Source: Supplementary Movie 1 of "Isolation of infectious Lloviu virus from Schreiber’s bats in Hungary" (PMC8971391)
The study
The authors sample Schreiber's bats (Miniopterus schreibersii) and their ectoparasites at a roost in northeastern Hungary for Lloviu virus (LLOV), a filovirus, using serology, RT-PCR, sequencing and cell culture inoculation.

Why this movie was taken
It is part of the cell culture tests of LLOV. SuBK12-08 cells, an SV40-transformed Miniopterus kidney line grown as a monolayer, were inoculated with LLOV and filmed with a CytoSMART live cell imaging system. The image is greyscale transmitted light with no fluorescent marker, so only cell outlines, brightness and texture can be read. There is one square field with black bars at the sides, and no uninfected control in the frame. There is no printed clock or scale bar; the virus dose, frame interval and total duration for this movie are not stated. The file has 210 frames, of which about 70 are distinct, so many are repeats. A companion movie shows Vero E6 monkey kidney cells.

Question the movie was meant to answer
Does the appearance of the cell layer change over time after inoculation with LLOV, and if so how, when and where in the field?

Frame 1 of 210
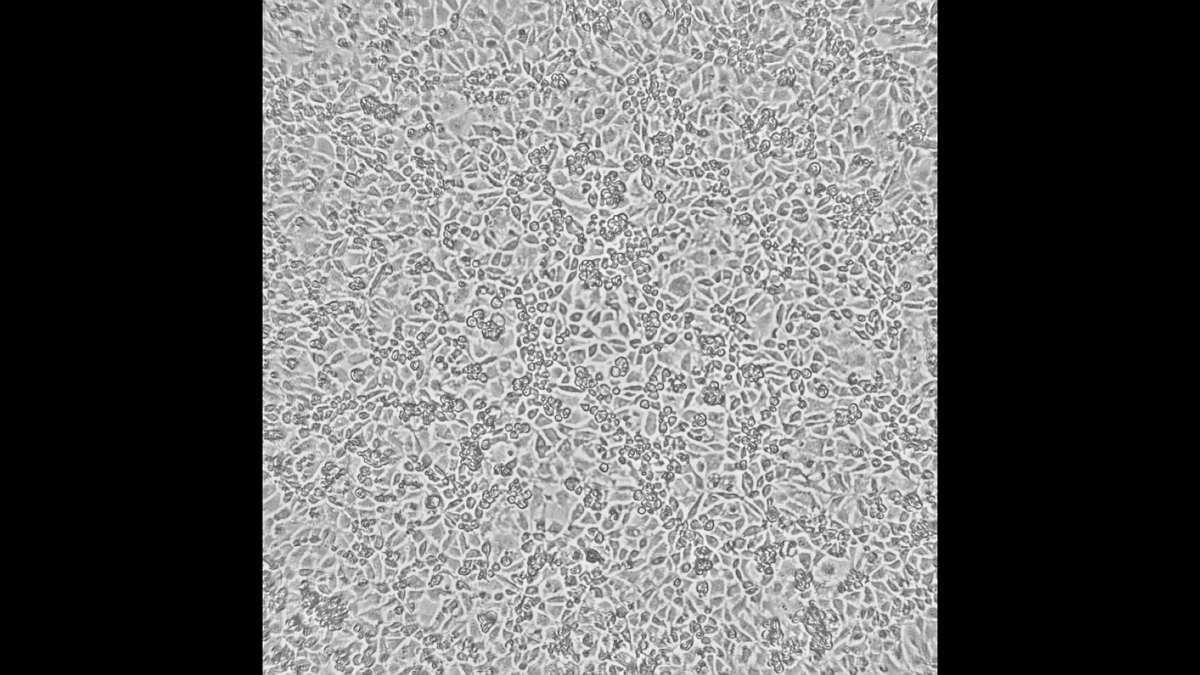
The Miniopterus kidney cells form a nearly confluent sheet, held to the dish and to one another, and they come from the bat species group in which LLOV naturally circulates. SV40 large T antigen disables p53 and Rb in such lines, so they keep dividing and tend to pile up where normal epithelium would stop. Most cells here are spread and polygonal or spindle-shaped, fitted closely together, with a few much larger, flat cells among them, perhaps polyploid, as is common in SV40-transformed lines.

Many small, rounded, refractile cells sit singly or in grape-like clusters over the sheet. They are probably a mixture of dividing, overcrowded, poorly attached and dying cells. With no uninfected control, and the time since inoculation unknown, they cannot be credited to the virus; they serve as the baseline.

In other work, filoviruses enter through the surface glycoprotein, which is cut by endosomal proteases and binds NPC1, then replicate in the cytoplasm and bud from the plasma membrane. None of this is visible in transmitted light. The film tests its consequence: whether infected cells lose adhesion, round up and detach, or whether the bat cells keep an intact layer. At this point the sheet is continuous, with no clear cell-free lesion.

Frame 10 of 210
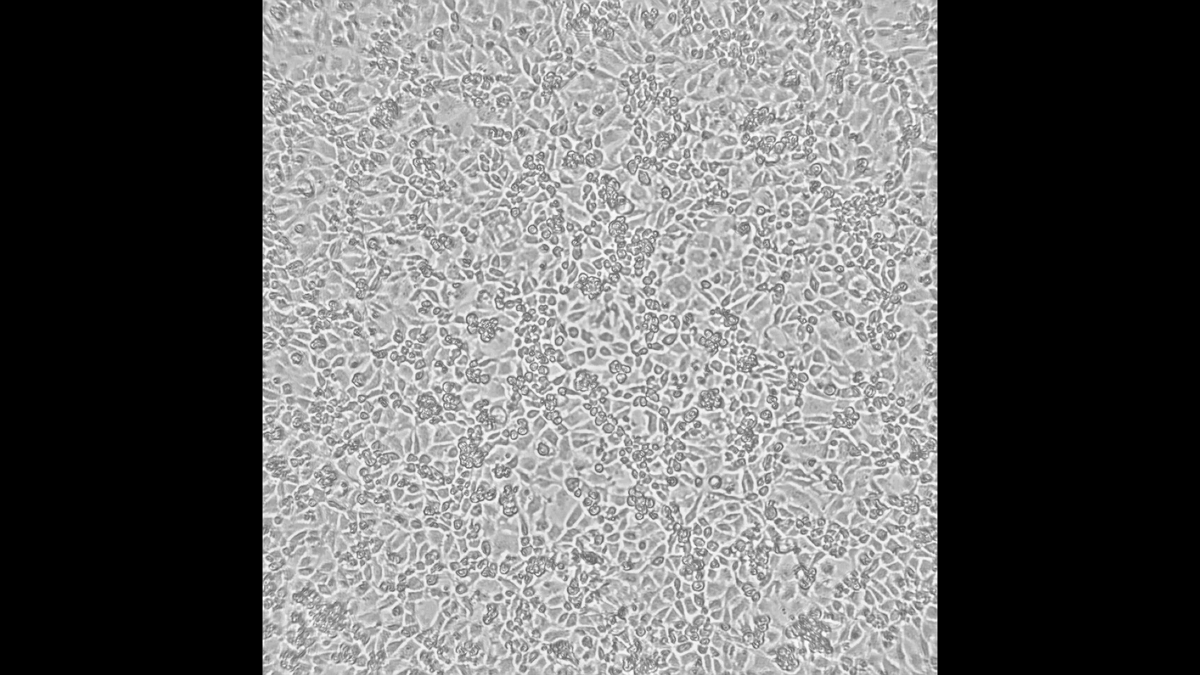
The bat kidney sheet stays alive and mobile and shows no breakdown. Its cells slide and change shape against their neighbours, but the layer remains continuous. Many of the same large flat cells, and the patch of polygonal cells near the centre, can still be recognised.

The rounded cells mostly rearrange. Most clumps keep their places while their outlines change. An elongated aggregate left of centre draws into compact balls, while one above the centre becomes smaller. Clumps that hold their positions are probably anchored to the sheet or to one another, so they are unlikely to be mainly loose, dead cells. Cell-cell adhesion and actomyosin tension could compact them, and crawling by the cells beneath would reshape them.

Small pale areas beside some clumps look like thin, spread cells rather than bare dish, though transmitted light cannot settle this. I see no spreading focus of rounding or detachment. That does not exclude infection, since filovirus replication can proceed before, or without, visible damage.

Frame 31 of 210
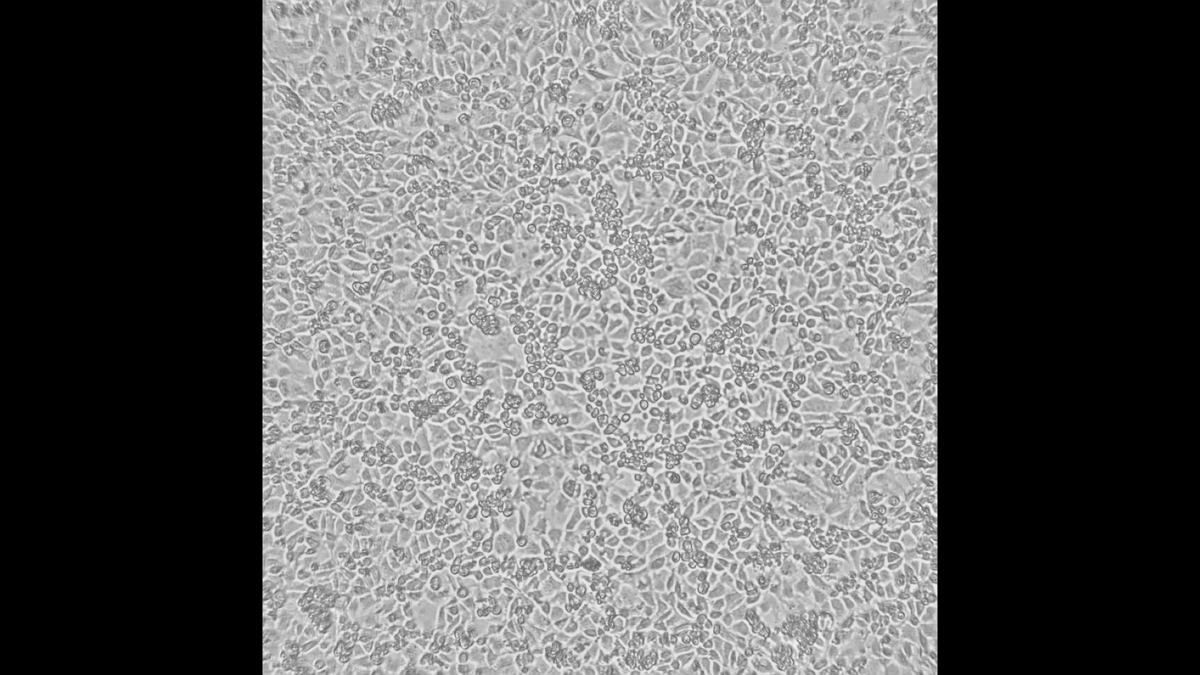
The bat kidney sheet is still reorganising rather than breaking down: small cells pack into clumps and cords, while thin, flat areas open between them. The clearest case is left of centre, where the pale area below an anchored clump widens gradually and a cord of small, rounded cells persists along its other side. Its faint, grainy texture resembles that of the large flat cells elsewhere, so a very spread cell probably occupies it, perhaps exposed as smaller neighbours crawl aside. Retraction leaving bare dish remains possible, and would be an early sign of weakened adhesion.

Around the centre, the polygonal cells keep their close contacts, and many clumps change shape without leaving. The rounded cells show no obvious field-wide increase or spreading front, so virus-induced damage is not evident yet. Crowding and motility in this transformed line could explain the changes.

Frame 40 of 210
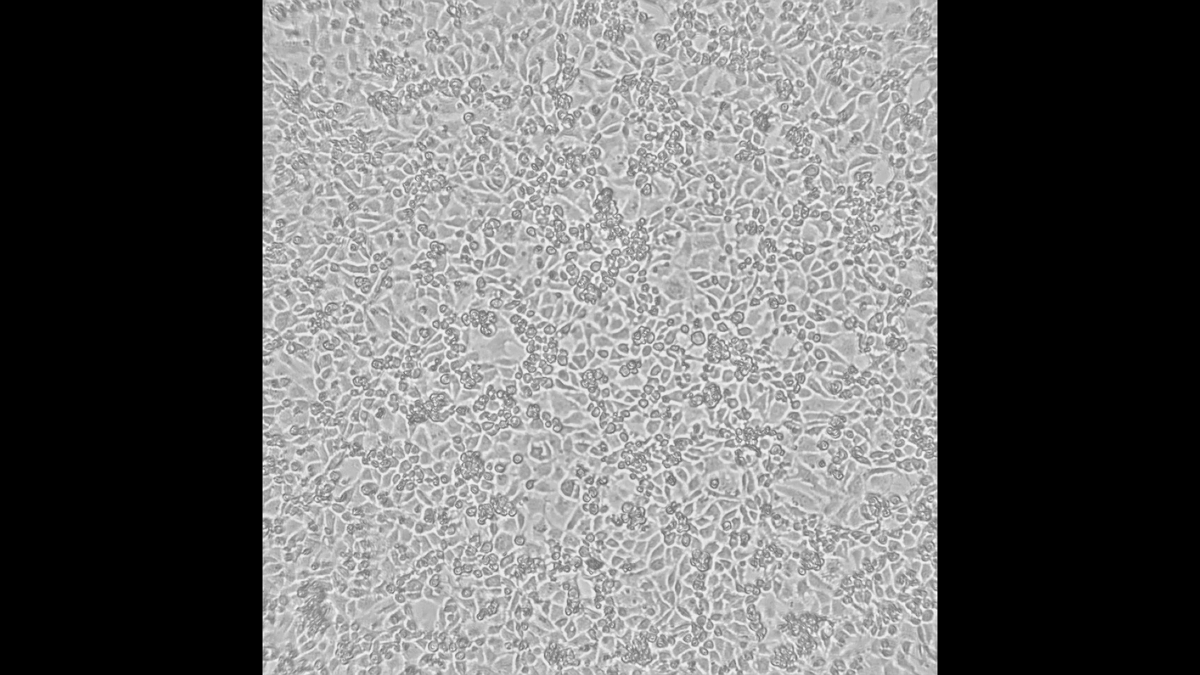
The bat kidney sheet keeps remodelling without losing its continuity. The widening left of centre has largely stalled: the pale area is about the same size, the clump above it is looser, and the cord of small cells still borders it. That fits a spread cell holding its place better than progressive retraction, although bare dish is not excluded. Just below, small cells rearrange into a loose ring, which shows that they still move and hold on to one another.

Farther down, a compact, angular cell body within a flat area becomes a rounder, ring-like profile. It could be a small cell lying on, or being engulfed by, a large flat one, or that cell's own nuclear region; the image cannot separate these. Right of centre, one rounded cell enlarges and does not visibly divide, so it may be arrested in mitosis or swelling before death.

These are isolated cells. Rounding has not spread to their neighbours, so there is still no recognisable focus of virus damage.

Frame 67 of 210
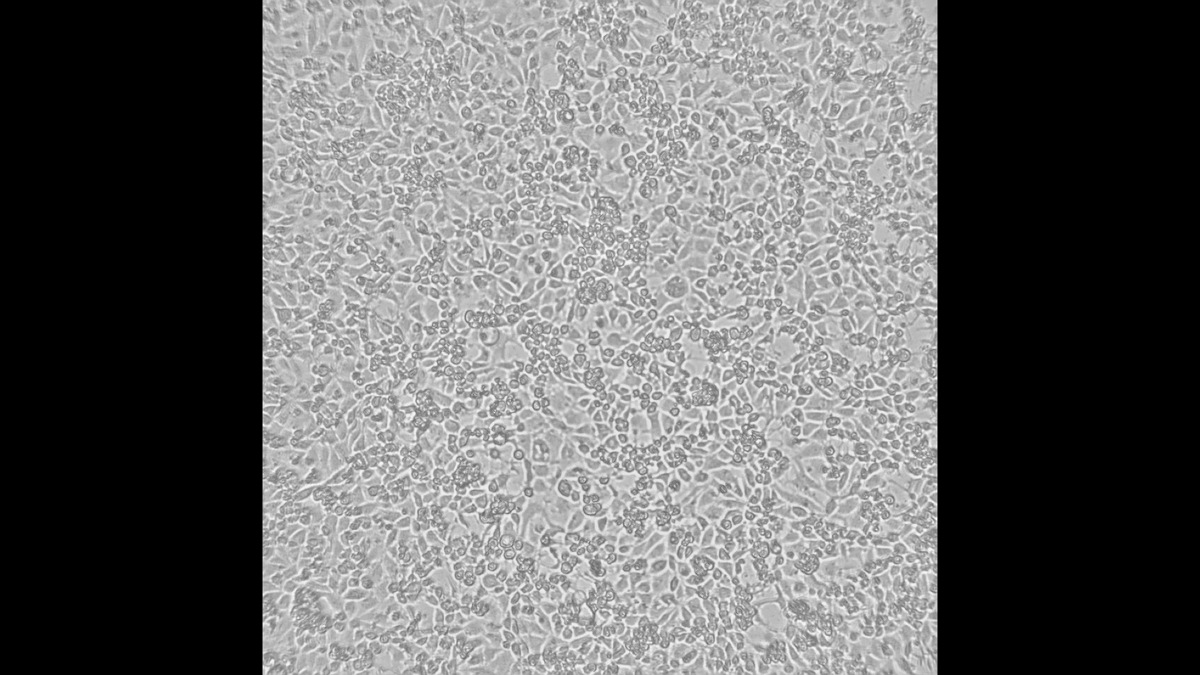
The bat kidney sheet now begins to loosen in scattered places, while most of it still holds. Right of centre a patch turns smooth and gains a toothed margin by about frames 49–52. Low on the right, an opening that is probably bare dish appears between frames 61 and 67. Nearby cells crowd into tighter groups, so contractile tension pulling on weakened adhesion could open the sheet, though migration alone could do the same.

A large, grainy cell near the centre draws in from a broad, flat outline to a compact, dark disc between about frames 49 and 61, while its neighbours stay spread. It is probably losing its own spread attachment.

A few cells also balloon. At the edge of the flat area left of centre, a thin-walled sphere swells steadily from about frame 43, pushing a dark body to one side, which suggests a fluid-filled vacuole. A second swollen, round cell becomes distinct lower down by frame 52. Similar spheres sat at the edges of clumps around frames 7–10 and were gone by frame 19, so ballooning is not new and cannot by itself mark infection.

Damage does not spread outward from one focus; early LLOV effects and overcrowding both remain possible.

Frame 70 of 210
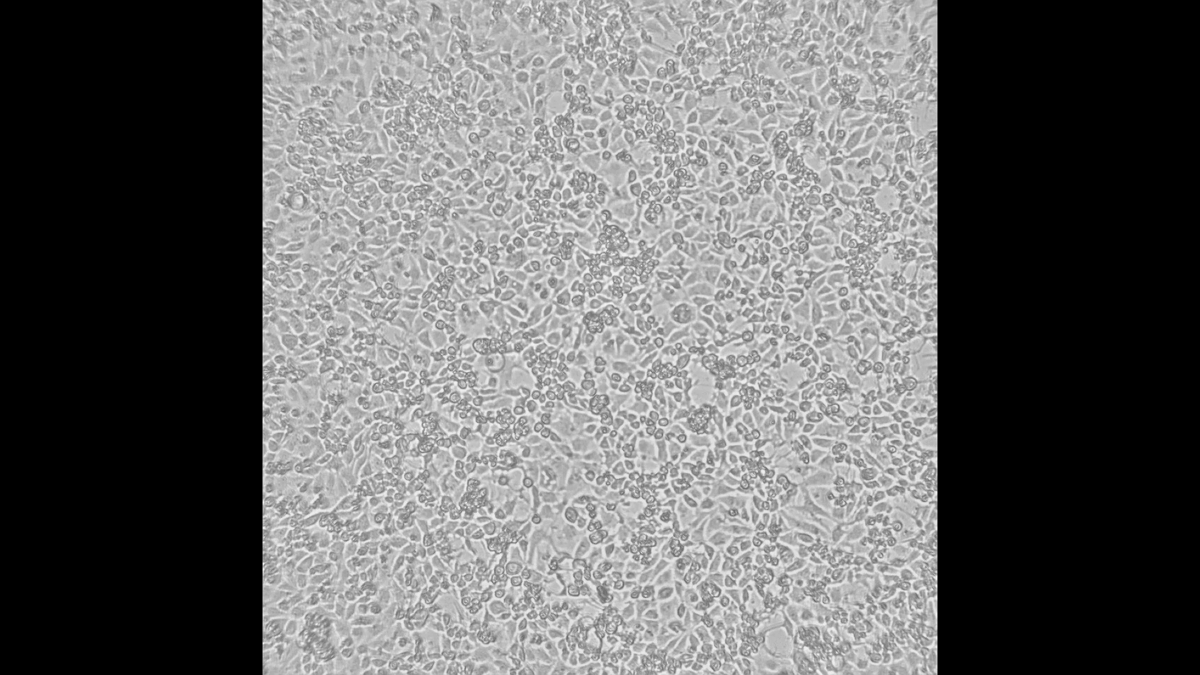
The bat kidney sheet continues to open at scattered weak points while its cells pull into tighter groups. The whole field is displaced together, so only changes relative to neighbouring cells count. The pale openings below the persistent large sphere and beside the clump right of centre become clearer and somewhat wider. Lower down, an opening that had already formed among small cells widens, and those cells stay joined across it by thin, stretched strands. Those strands suggest cells under tension that still hold on to one another, so retraction now seems likelier there than simple crawling apart.

Not all swelling lasts: the second ballooned cell, lower down, is now smaller and less refractile, so it may be regaining volume control and flattening again. The ring-like body in the lower flat area also fades.

Polygonal cells between the openings keep most of their contacts. This patchy loosening fits early LLOV damage or crowding stress; without a control, neither is established.

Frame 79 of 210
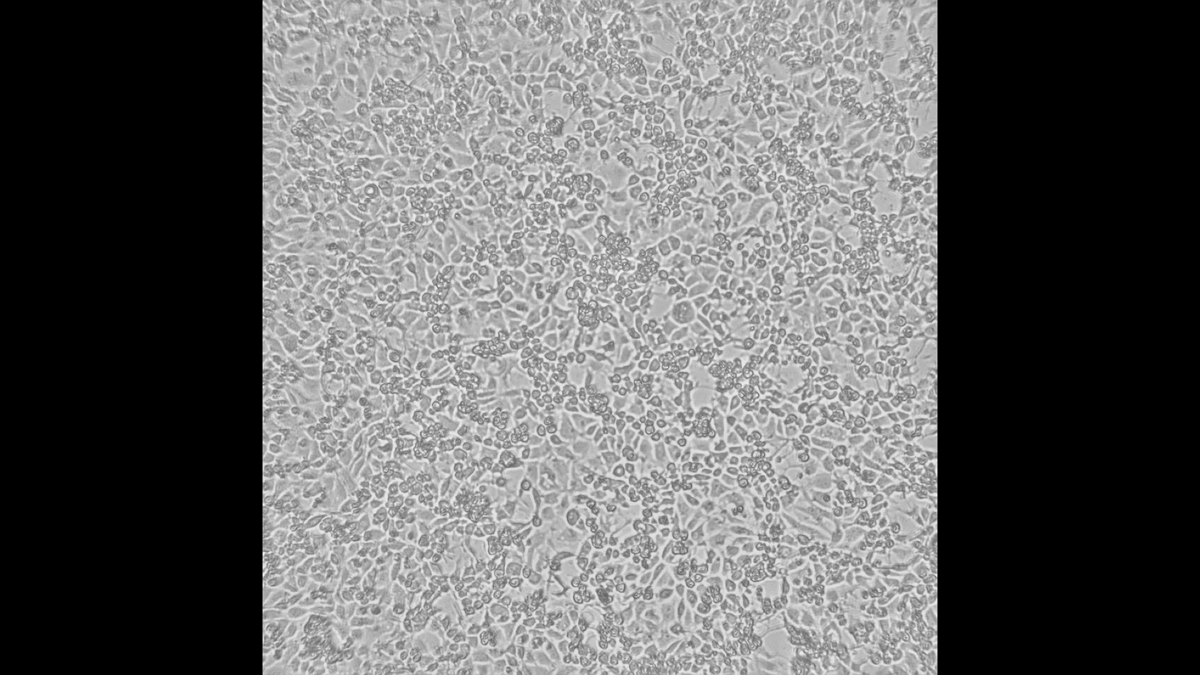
The bat kidney sheet is now losing contacts inside its most coherent region. Among the central polygonal cells, which had largely kept their junctions, a small smooth patch beside the large, round, grainy cell roughly doubles between frames 70 and 79 and becomes a clear gap. The grainy cell, already rounded, stays in place, so its smaller neighbours have probably contracted or crawled away from it. Elsewhere small cells draw into tighter groups, and the openings right of centre persist while others widen near the right edge and low on the right. Failure at many separate points fits tension acting on weakening adhesion better than one expanding plaque.

The large thin-walled sphere left of centre loses its refractile rim step by step between frames 70 and 79, leaving a faint ring of about the same width. It is probably thinning or flattening rather than bursting, since nothing abrupt happens to it.

Most cells remain attached. Loosening of formerly stable contacts makes ordinary reshuffling a less complete explanation, but LLOV damage and overgrowth stress still cannot be separated without a control.

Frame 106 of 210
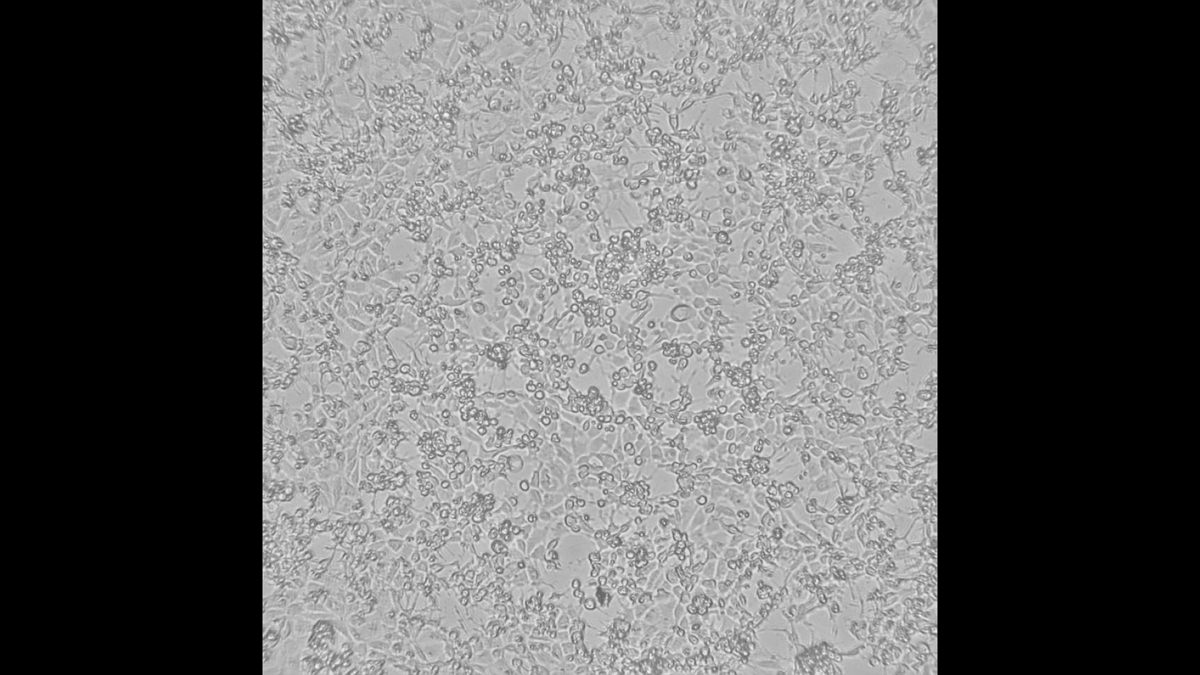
The bat kidney sheet is now breaking up into islands, clumps and stringy cells. A focus shift between frames 82 and 85 exaggerates the thinning, so the firm evidence comes from later. From frame 88 to 106, the smooth, cell-free area roughly doubles as openings widen and begin to join in the centre and toward the right edge, while small, rounded cells gather into larger clusters above and right of centre. Spindly cells and thin strands span or fringe several openings. These are probably retraction fibres, left as cells contract while still anchored at a few points.

The large grainy cell near the centre, already rounded, loses its grainy texture and becomes a sharply rimmed oval, so it is probably standing higher off the dish.

Flat cells still hold together in patches, especially to the left and below the centre. Widespread retraction and rounding resemble a cytopathic effect, making LLOV damage more plausible. Exhausted medium or overgrowth could also do this, although in other work this cell line could be kept for up to two weeks without passaging and showed no cytopathic effect [PMC8849519]. Lysis and viral replication cannot be read here.

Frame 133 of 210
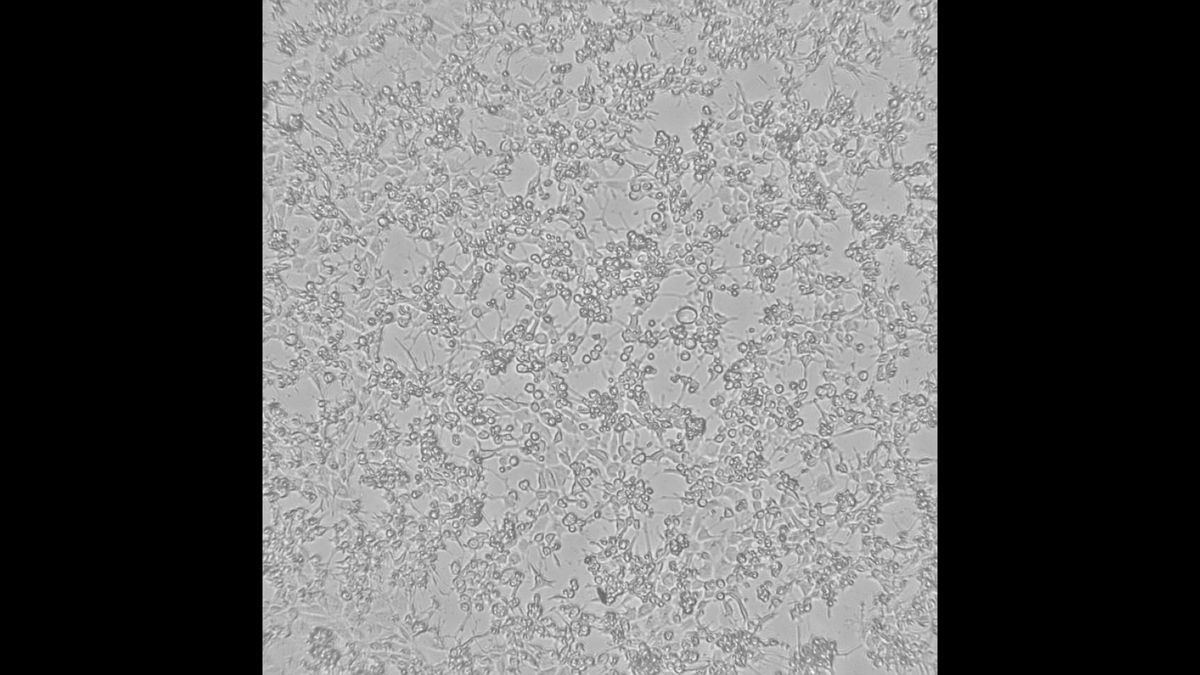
The bat kidney sheet is giving way to an open network of cords and clumps. Near the centre, the polygonal patch beside the large grainy cell fails in order: by about frames 115 to 119 its far side pulls away, leaving a narrow strip, which then thins to a few rounded cells and fine strands. The grainy cell keeps its place but becomes rounder and more sharply rimmed as bare dish opens around it.

Elsewhere, openings merge above the centre and toward the right edge, fringed by spiky, contracted cells. The smooth, cell-free area roughly doubles again. Many rounded cells stay clustered, so loss of spreading is outpacing detachment, and rounding alone does not show death. Flat patches survive lower down and to the left.

In other work, high levels of Ebola glycoprotein make cells lose contacts with each other, round up and detach, and the glycoprotein masks β1 integrin rather than removing it from the surface [PMC2936550]; LLOV glycoprotein might act similarly. Steady, field-wide progression strengthens the case for a cytopathic effect, but without a control, nutrient exhaustion or overgrowth remains possible.

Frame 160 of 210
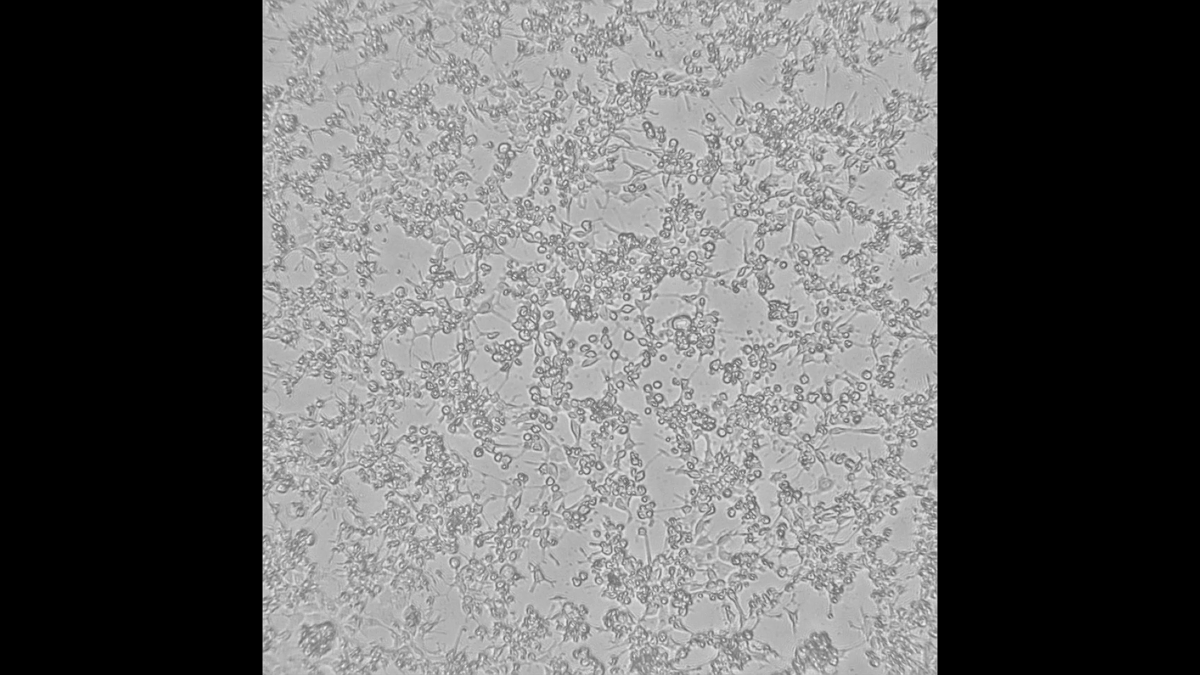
The bat kidney sheet now loses much of the flat-cell patch that had survived below the centre, and the remaining cells are increasingly strung along cords and clumps. Here a gap beside a rounded cluster widens between about frames 137 and 151, then extends upward through the thinning flat cells by frame 160. Many cells along it become narrow or rounded, which fits retraction after loss of spread adhesion.

Attachment fails unevenly. One rounded cell stays at the end of a long, straight strand as the opening grows, probably a retraction fibre or stretched process under tension. A branched cell lower down keeps its arms while largely isolated. The large grainy cell is still present, but its outline becomes less regular as small cells crowd against it.

Clumps persist with no obvious mass clearance, so bare area grows mainly by contraction and clustering; some detachment could go unseen. This continues the cytopathic-like pattern without proving viral cause or cell death.

